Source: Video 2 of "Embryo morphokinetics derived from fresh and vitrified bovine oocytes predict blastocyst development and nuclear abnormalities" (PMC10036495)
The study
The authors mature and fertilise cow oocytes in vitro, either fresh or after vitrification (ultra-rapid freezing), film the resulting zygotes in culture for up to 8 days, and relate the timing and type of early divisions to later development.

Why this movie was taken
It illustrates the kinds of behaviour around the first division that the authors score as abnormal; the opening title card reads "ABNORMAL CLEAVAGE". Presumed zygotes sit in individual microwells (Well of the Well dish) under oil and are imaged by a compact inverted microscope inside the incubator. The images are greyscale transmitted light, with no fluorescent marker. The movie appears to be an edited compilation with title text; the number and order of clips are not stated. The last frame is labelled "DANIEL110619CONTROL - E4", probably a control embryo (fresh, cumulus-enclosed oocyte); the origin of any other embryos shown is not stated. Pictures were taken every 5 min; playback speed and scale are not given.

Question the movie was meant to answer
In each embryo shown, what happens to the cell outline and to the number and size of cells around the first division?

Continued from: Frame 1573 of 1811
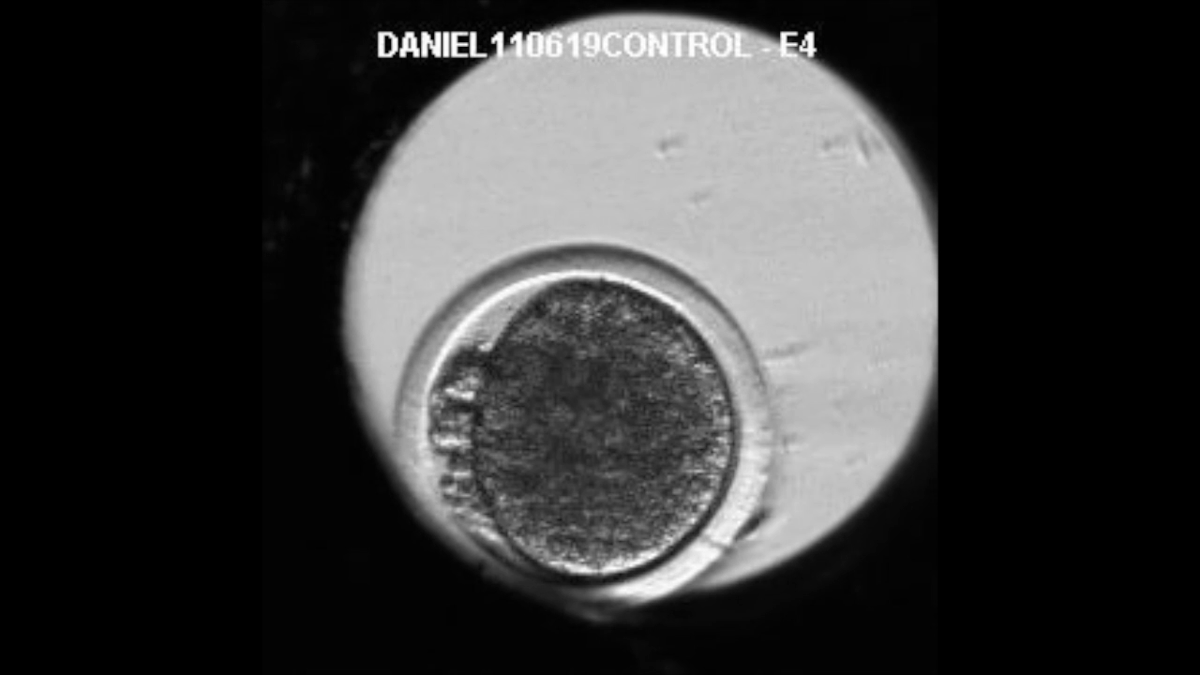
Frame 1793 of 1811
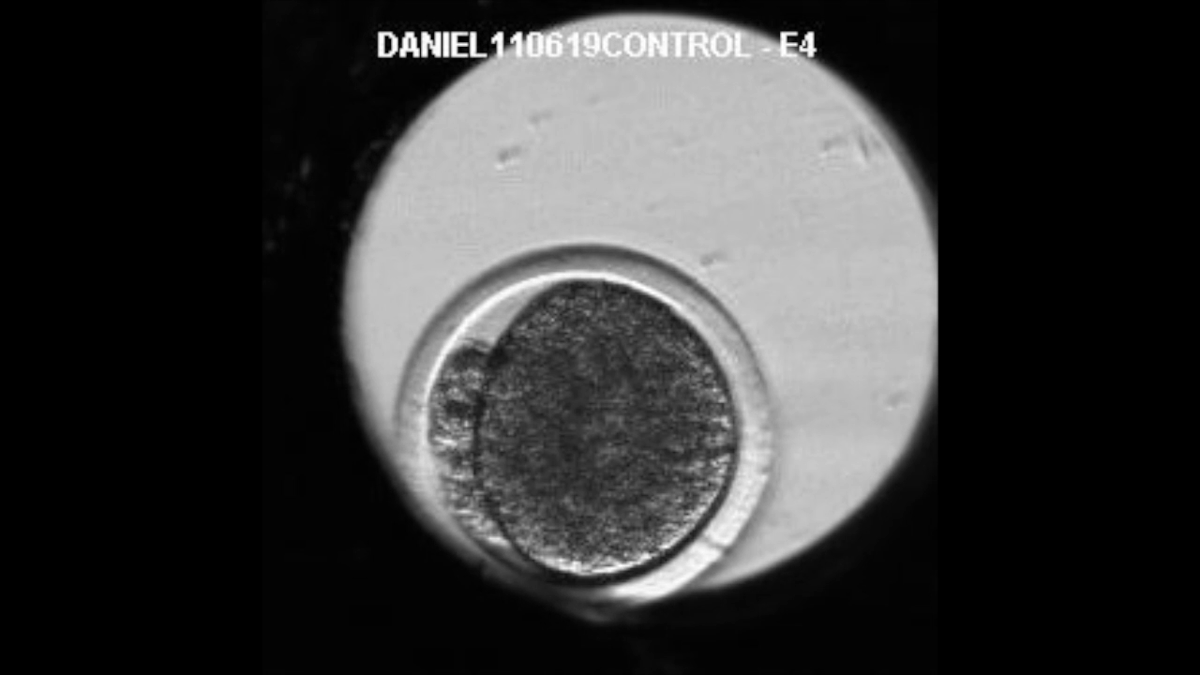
E4 remains a single re-fused cell to the end of this stretch: no notch opens, no boundary returns, and the outline stays smooth. If playback speed is constant, the cell has now been whole for about as long as it spent as two blastomeres, so the regression looks lasting and not a brief relaxation between furrows. The cell may be in a long interphase, possibly binucleate, or arrested. The lipid-rich cytoplasm keeps shifting in fine grain without settling into a new pattern, and no nuclei or spindle can be made out, so neither state can be told from the other.

The small bodies hardly change. They keep the same place and nearly the same visible area between cell and zona, and their outlines soften only slightly, which is too little to show swelling, clumping or breakdown. The cell's edge beside them stays a continuous line, so there is no sign that they are being taken back in now. Without a second cleavage, the predicted multipolar spindle remains untested.

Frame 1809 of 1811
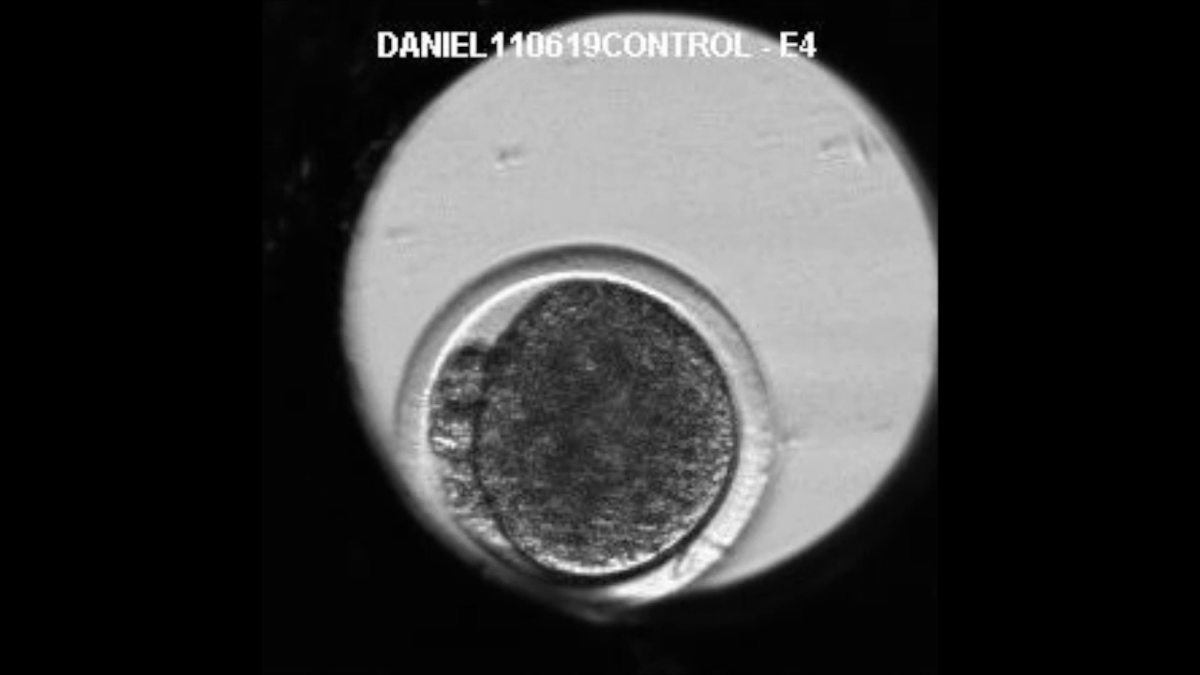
E4 ends the movie as one re-fused cell: no furrow forms, no boundary returns, and the cortex stays smoothly rounded. Patches of lipid-rich cytoplasm lighten and darken without a lasting direction. The droplets may still be moving, but this does not show whether the cell is in interphase or arrested, or whether it holds two nuclei. The small bodies remain a separate mass between cell and zona, so these probable fragments are not visibly taken back in.

E4's visible sequence is therefore one cell, two large blastomeres, then one cell again, with no second cleavage filmed. The two cells' sizes cannot be compared, because the caption covered part of the lower one for as long as both existed. The first embryo and E8 instead cleaved into apparently three cells, E8 after ruffling. If "control" means fresh oocytes, vitrification is not required for any of these behaviours. Three chosen embryos cannot show how common they are, or what became of each one.

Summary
The bovine zygote divides without growing: spindles set the division plane, actomyosin furrows partition the cytoplasm, and a midbody must seal the daughters. Three control-labelled embryos show this failing differently. Times are frame numbers, since playback speed is unknown.

The first embryo (10022044-E8) is one round cell until about 249, cleaves abruptly at 253-261, and holds three apparent blastomeres from about 333 to 509. At 513-521 it divides again, to at least four outlines. In the second (110619-E8) the cytoplasm begins to clear along one margin before the surface changes; the cortex ruffles from about 685 to 765, is smooth at 769-793, then furrows cut in from 797, leaving two large cells and one smaller cell at 833. Later reshaping (961-981 and 1117-1137) probably includes further division. The third (E4) starts as one cell beside small bodies (1177), notches at 1217, forms two blastomeres, loses the boundary between 1513 and 1517, and stays single to 1809.

Abnormal spindle number or shape and an unsealed midbody are plausible causes, but dark lipid hides spindles, nuclei and midbodies.

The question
The movie answers this partly: outline changes are clear, but exact cell numbers and volumes are not. The first embryo goes from one round cell to three apparent blastomeres, one looking larger (249-261, 333-409). The second ruffles while undivided, rounds up, then cleaves into two large cells and a smaller one (685-833); the small cell's separation is unproven, and its cleft fades from the rim by about 861. E4 goes from one cell to two large blastomeres, then back to one smooth cell (1217, 1341, 1513-1517), supporting reverse cleavage; a caption covers part of its lower cell, so the two sizes cannot be compared. Overlap could hide cells, and areas are not volumes. Three selected embryos give no frequencies and no comparison with vitrified oocytes.

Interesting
E4's furrow regresses late and fast: about 300 frames after its first notch, in four frames or fewer. The first embryo began its second cleavage about 260 frames after its first, so, if playback speed is the same, E4 may have fused as it approached its own second mitosis. Failed abscission, leaving a binucleate cell, or true membrane fusion could explain it. I am confident of the reversal, but not of its cause or cell-cycle timing. Membrane and chromatin labelling, or dye injected into one blastomere to test for an open bridge, would separate them.

Lipid moves with cortical activity. In the second embryo a pale margin was about as bright as the centre at 613, three times brighter at the height of ruffling (757), and nearly even again at 797, just as furrows opened. E4's clear zones appear during cleavage and largely refill by about 1421, well before fusion. An embryo in the companion movie that reached blastocyst shows similar clear margins at two cells, so they do not mark abnormality. I am fairly sure of the pattern, though cell thickness contributes. Live lipid and tubulin imaging, with gentle microtubule or actin inhibition, would test the forces involved.

E4's small bodies precede its cleavage, are joined by new blebs from the upper cell (1257-1277), shrink in visible area by about a third before fusion (1345-1505), and then persist unchanged (1573-1809). They may be fragments that removed cytoplasm or chromosomes, or polar-body remnants, and some may have been drawn back in. I am confident that many persist, but not what they are. DNA staining and single-fragment sequencing could identify them.

